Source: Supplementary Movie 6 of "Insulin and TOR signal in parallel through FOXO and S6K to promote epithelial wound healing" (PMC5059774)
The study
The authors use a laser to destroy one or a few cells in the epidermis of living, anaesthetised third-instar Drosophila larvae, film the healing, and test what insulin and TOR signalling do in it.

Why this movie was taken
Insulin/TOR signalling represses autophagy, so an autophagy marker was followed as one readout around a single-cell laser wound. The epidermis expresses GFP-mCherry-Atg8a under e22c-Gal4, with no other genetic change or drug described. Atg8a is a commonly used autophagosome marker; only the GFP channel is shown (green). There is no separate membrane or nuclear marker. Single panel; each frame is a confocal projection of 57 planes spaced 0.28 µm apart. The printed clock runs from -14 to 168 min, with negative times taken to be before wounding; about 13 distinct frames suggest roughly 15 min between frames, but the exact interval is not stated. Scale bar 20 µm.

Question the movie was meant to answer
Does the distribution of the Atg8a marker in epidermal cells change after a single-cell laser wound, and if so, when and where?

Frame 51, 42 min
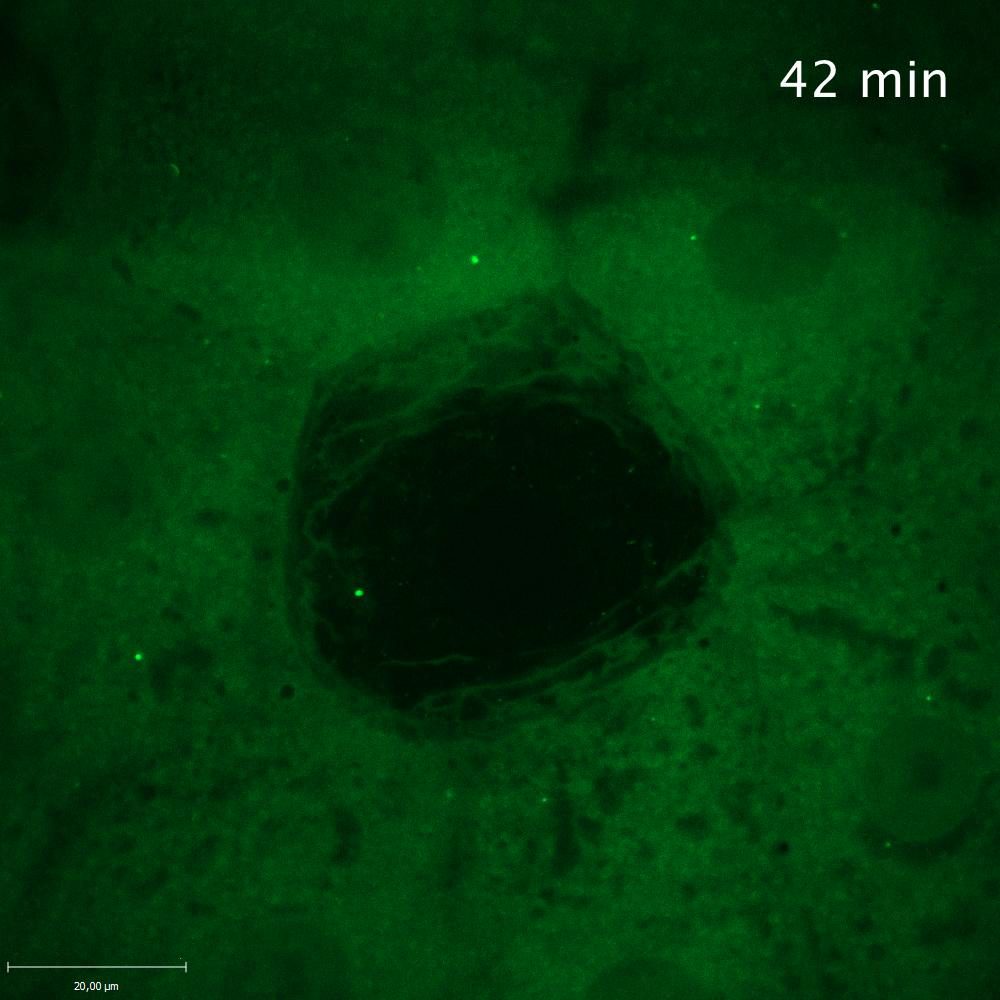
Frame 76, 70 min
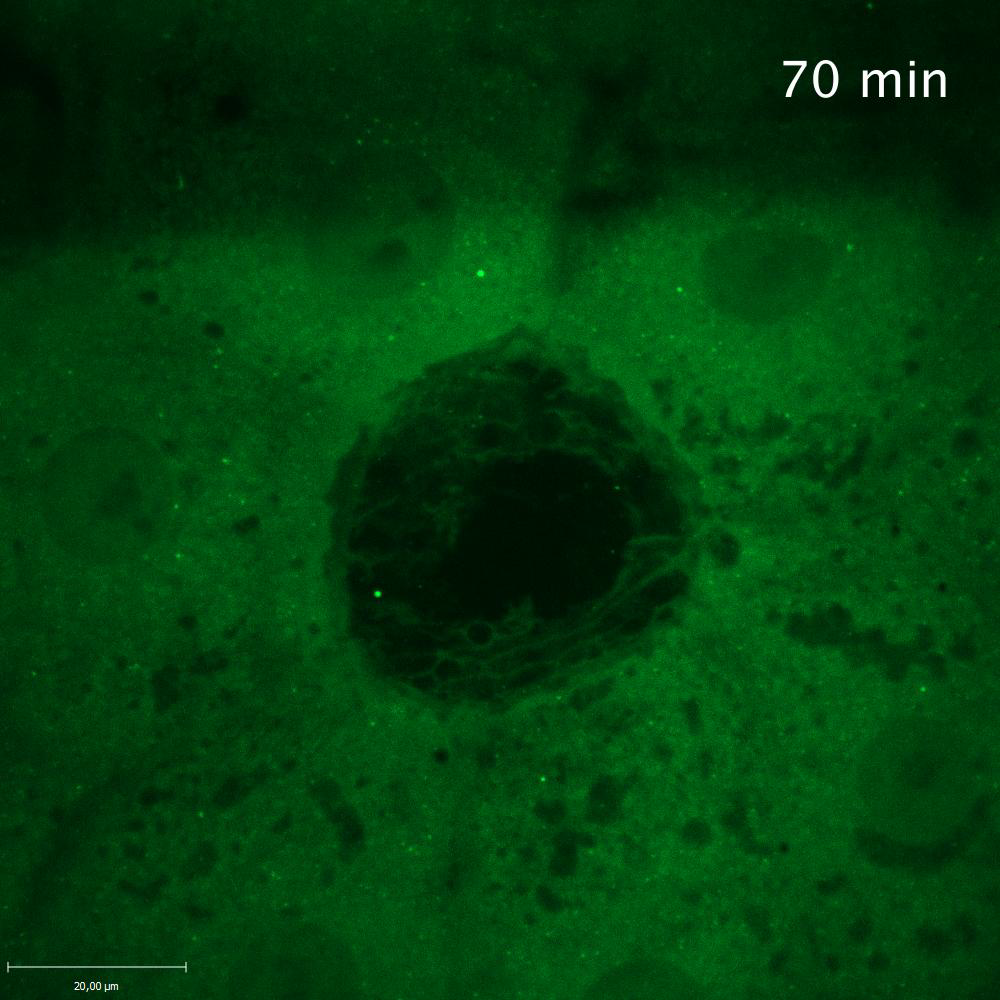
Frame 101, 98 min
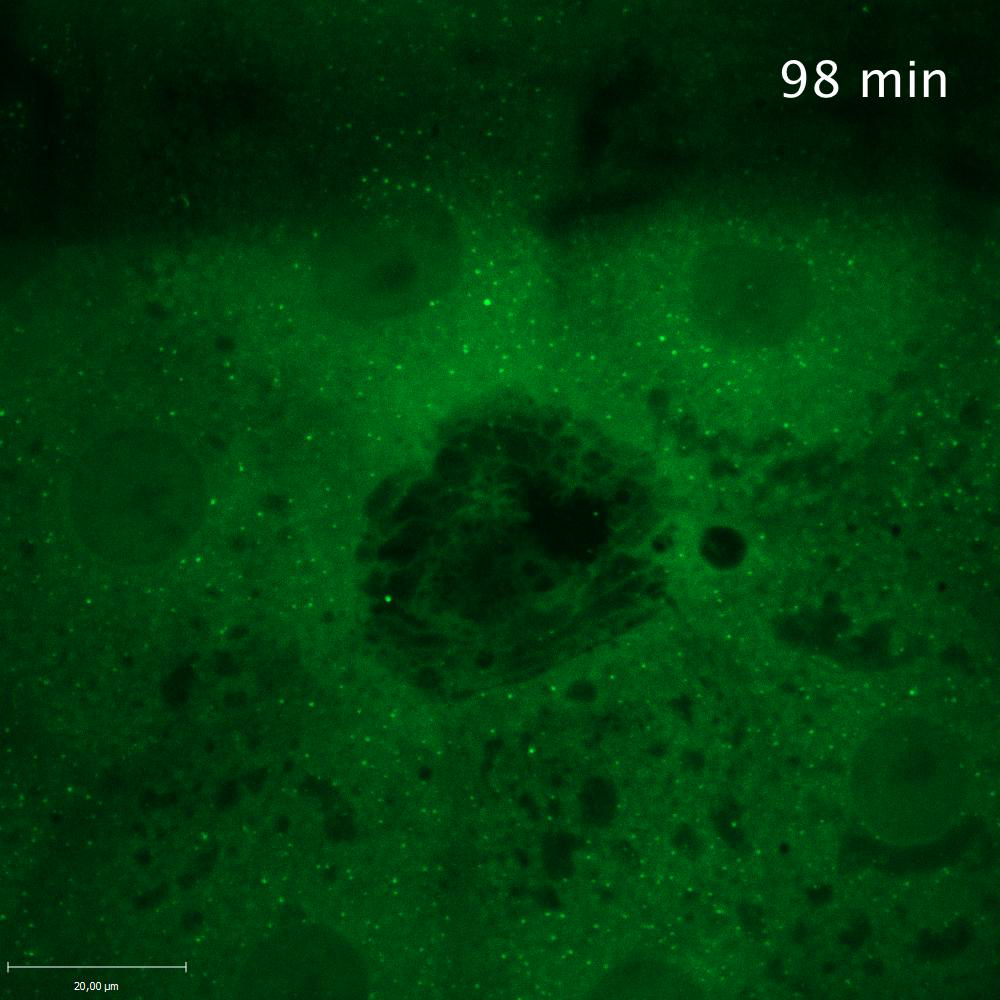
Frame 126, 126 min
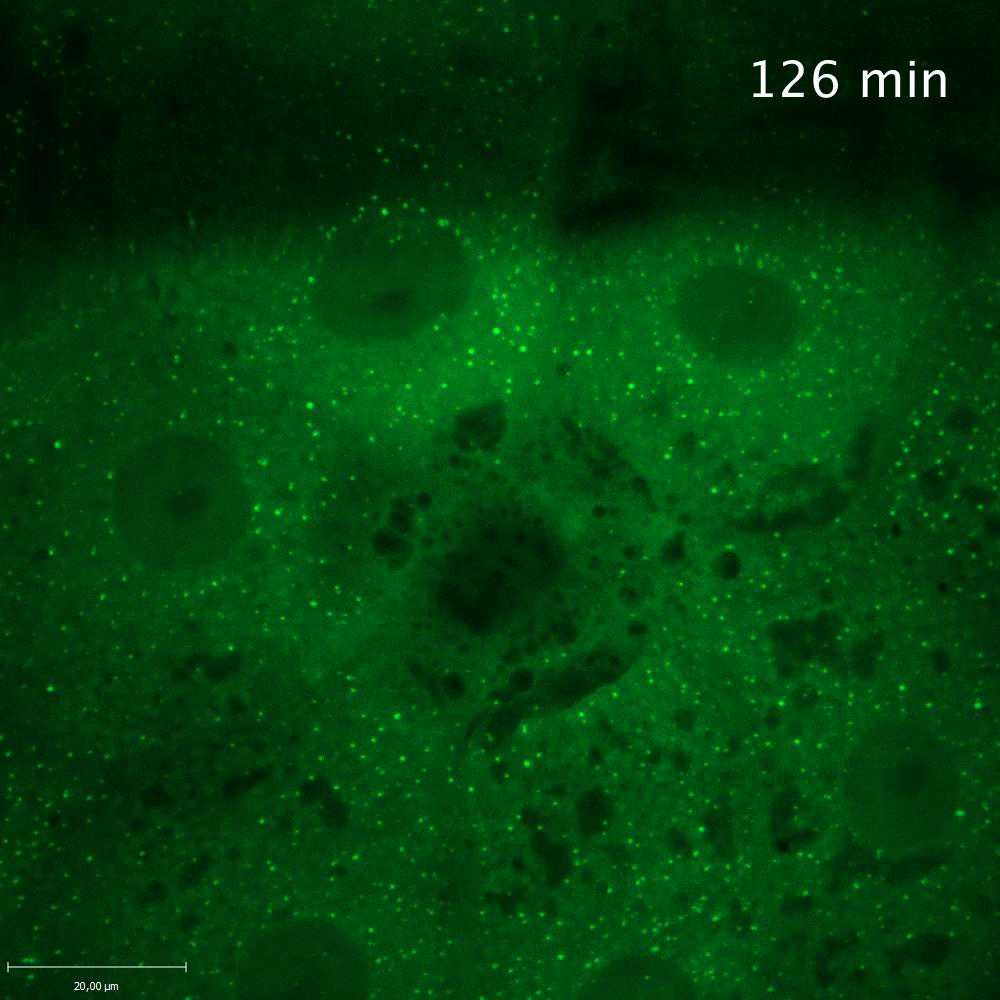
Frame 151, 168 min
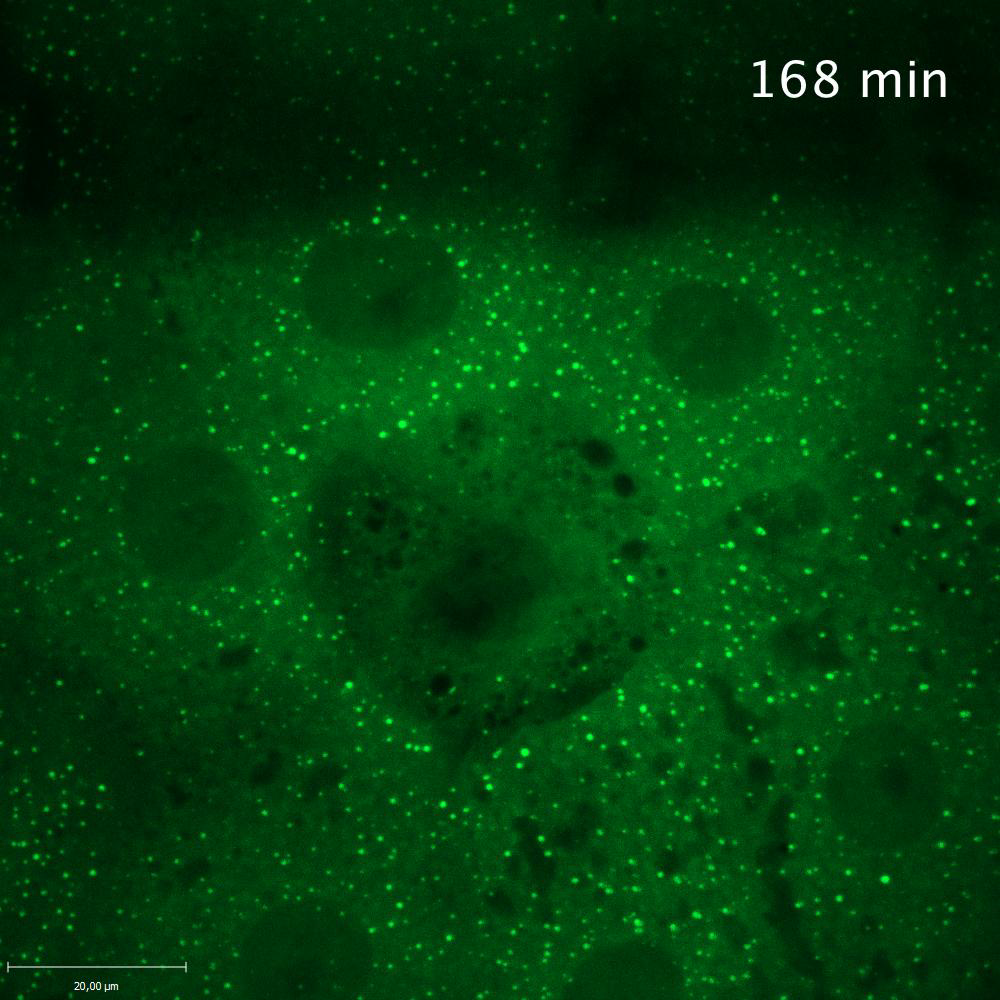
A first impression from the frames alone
Atg8a puncta appear late and nearly together across the field, with no wave spreading from the wound. Frames: puncta are sparse at 56 min, faint at 70, modest at 84 and abundant by 98, at similar density near and far from the wound and without a rim ring. Closure is already well advanced by then. Established: a signal diffusing from a wound usually gives a graded or spreading response, and falling insulin/TOR activity permits Atg1-driven autophagy. Inference: the cells share a slow, tissue-wide trigger, such as fading insulin signalling, stress from anaesthesia or mounting, repeated laser exposure, or a wound signal that equalises quickly. The sampling of about 14 min could hide a fast wave.

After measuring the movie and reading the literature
Self-digestion spots appear late, together near wound
About 70 to 100 minutes after one skin cell of a fly larva is destroyed, bright spots of an autophagy marker appear in all six surviving cell areas in view at about the same time, as the source paper largely reports, but the view reaches only about one cell away from the wound.

Two limits come first. The movie shows one animal, and all six cell territories I could define touch the wound. It cannot say what happens in later rows, and no unwounded Atg8a movie exists among the files to compare.

Within that view the observation is real. When one epidermal cell is destroyed, its neighbours stay almost free of bright Atg8a spots while they close most of the hole, then fill with them. Density was lowest at 42-56 min (0.17-0.19 per 100 µm²), reached 0.99 at 84 min and 2.32 at 98 min, and levelled near 8. The rise occurred in 6 of 6 territories and survives un-normalised counting and a dark-spot control. The opening had by 84 min shrunk from 1,966 to 369 µm².

The cells act nearly, not exactly, together. Half-rise times were 109-123 min by territory, a spread of one imaging interval, and 111-118 min by distance band, with no resolvable slope (0.07 min/µm, interval -0.30 to 0.39). A delay of up to about 17 min across the field remains possible. Some measurements lean the other way: a small rim excess at 84 min, from ten spots, and the lowest density in the farthest band at 98-112 min. A wider field in Supplementary Fig. 5C shows spots at the rim at 84 min and across the view at 126 min, so a gradient over several rows is not excluded.

The interpretation divides. A slow trigger shared by neighbouring cells fits. General stress from ether, mounting or scanning as the whole cause does not: the paper imaged an unwounded segment of the same larvae and reported no accumulation there, though it looks slightly more granular with time. Fading insulin signalling is unproven. Endogenous FOXO returns to nuclei on roughly the right schedule, but in 0 of 5 front-row nuclei did it exceed its pre-wound level, and the authors called reduced insulin signalling conjecture. Overexpressed FOXO is said to exceed it. Cause and spot identity are untested here.

The source paper already states the late onset, the reach of four cells and the absence in a distant segment, and Fig. 3a is this movie. What I add is onset timing across one cell row, and an early fall in spots in 6 of 6 territories that began partly before wounding could act and may be bleaching or scan patterning. The finding is sound but mostly already told.

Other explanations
1. Stress from ether, mounting or scanning alone (about 10%). For: synchrony; FOXO enters nuclei on initial imaging; segment A4 looks somewhat more granular at 84 min. Against: no comparable spot accumulation in unwounded A4 of the same larva, n=3 by the legend.
2. A graded or spreading response that this small field and 14 min sampling cannot resolve (about 35%; can be true together with the best explanation). For: Supplementary Fig. 5C at 84 min has spots lining the wound rim while many surrounding cells have few; weak rim excess here at 84 min; lowest density in the farthest band at 98-112 min. Against: onset slope indistinguishable from zero.
3. Ingested debris as the sole cause (about 15%). For: neighbours engulf debris. Against: spots spread through whole cells and are reported four cells away. Debris uptake was not measured with Atg8a.
4. Slower clearance or less acidic autolysosomes, leaving GFP unquenched, rather than more autophagosomes (about 20%; untested, may coexist).
5. Focus or display artefact (under 5%). Dark-structure sharpness stays 1.3-1.7 to 112 min while spots rise about 20-fold; relative and absolute counts agree. After that the index rises to 2.7, partly because the spots themselves contribute.

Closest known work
PMC5059774 (opened; the source, nearest): same movie, onset about 80 min, several cell rows, unwounded-segment control. Left over: onset plotted against distance and by cell, within one cell row only.
PMC13597085 (opened): syncytia around pupal wounds depend on Atg1; cites Kakanj et al. 2022 EMBO J. for autophagy genes needed for syncytia around small larval laser wounds. The passages read give no Atg8a timing. The EMBO J. paper was not found by search and not read, so it may already contain this timing.
PMC479041 (abstract only): larval puncture wounds, syncytium and a graded JNK signal; no autophagy.
PMC3629559 (abstract only): calcium wave several rows from embryo wounds.

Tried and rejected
Focus, bleaching, saturation and repeated frames as causes of the rise: rejected.
Spot contrast against distance: Spearman 0.01-0.07, no meaningful trend (one time point p = 0.04).
Rim ring against the moving edge: weak excess at 84 min only; bands beside the late wound are unreliable because the footprint mask shrinks unevenly.
Endogenous FOXO above its starting level late: not seen, but masks were fixed in place, some objects were drawn arrows and were dropped, and bleaching is uncorrected.
Calcium movie: a change within seconds to minutes, which alone cannot set an 80 min delay.

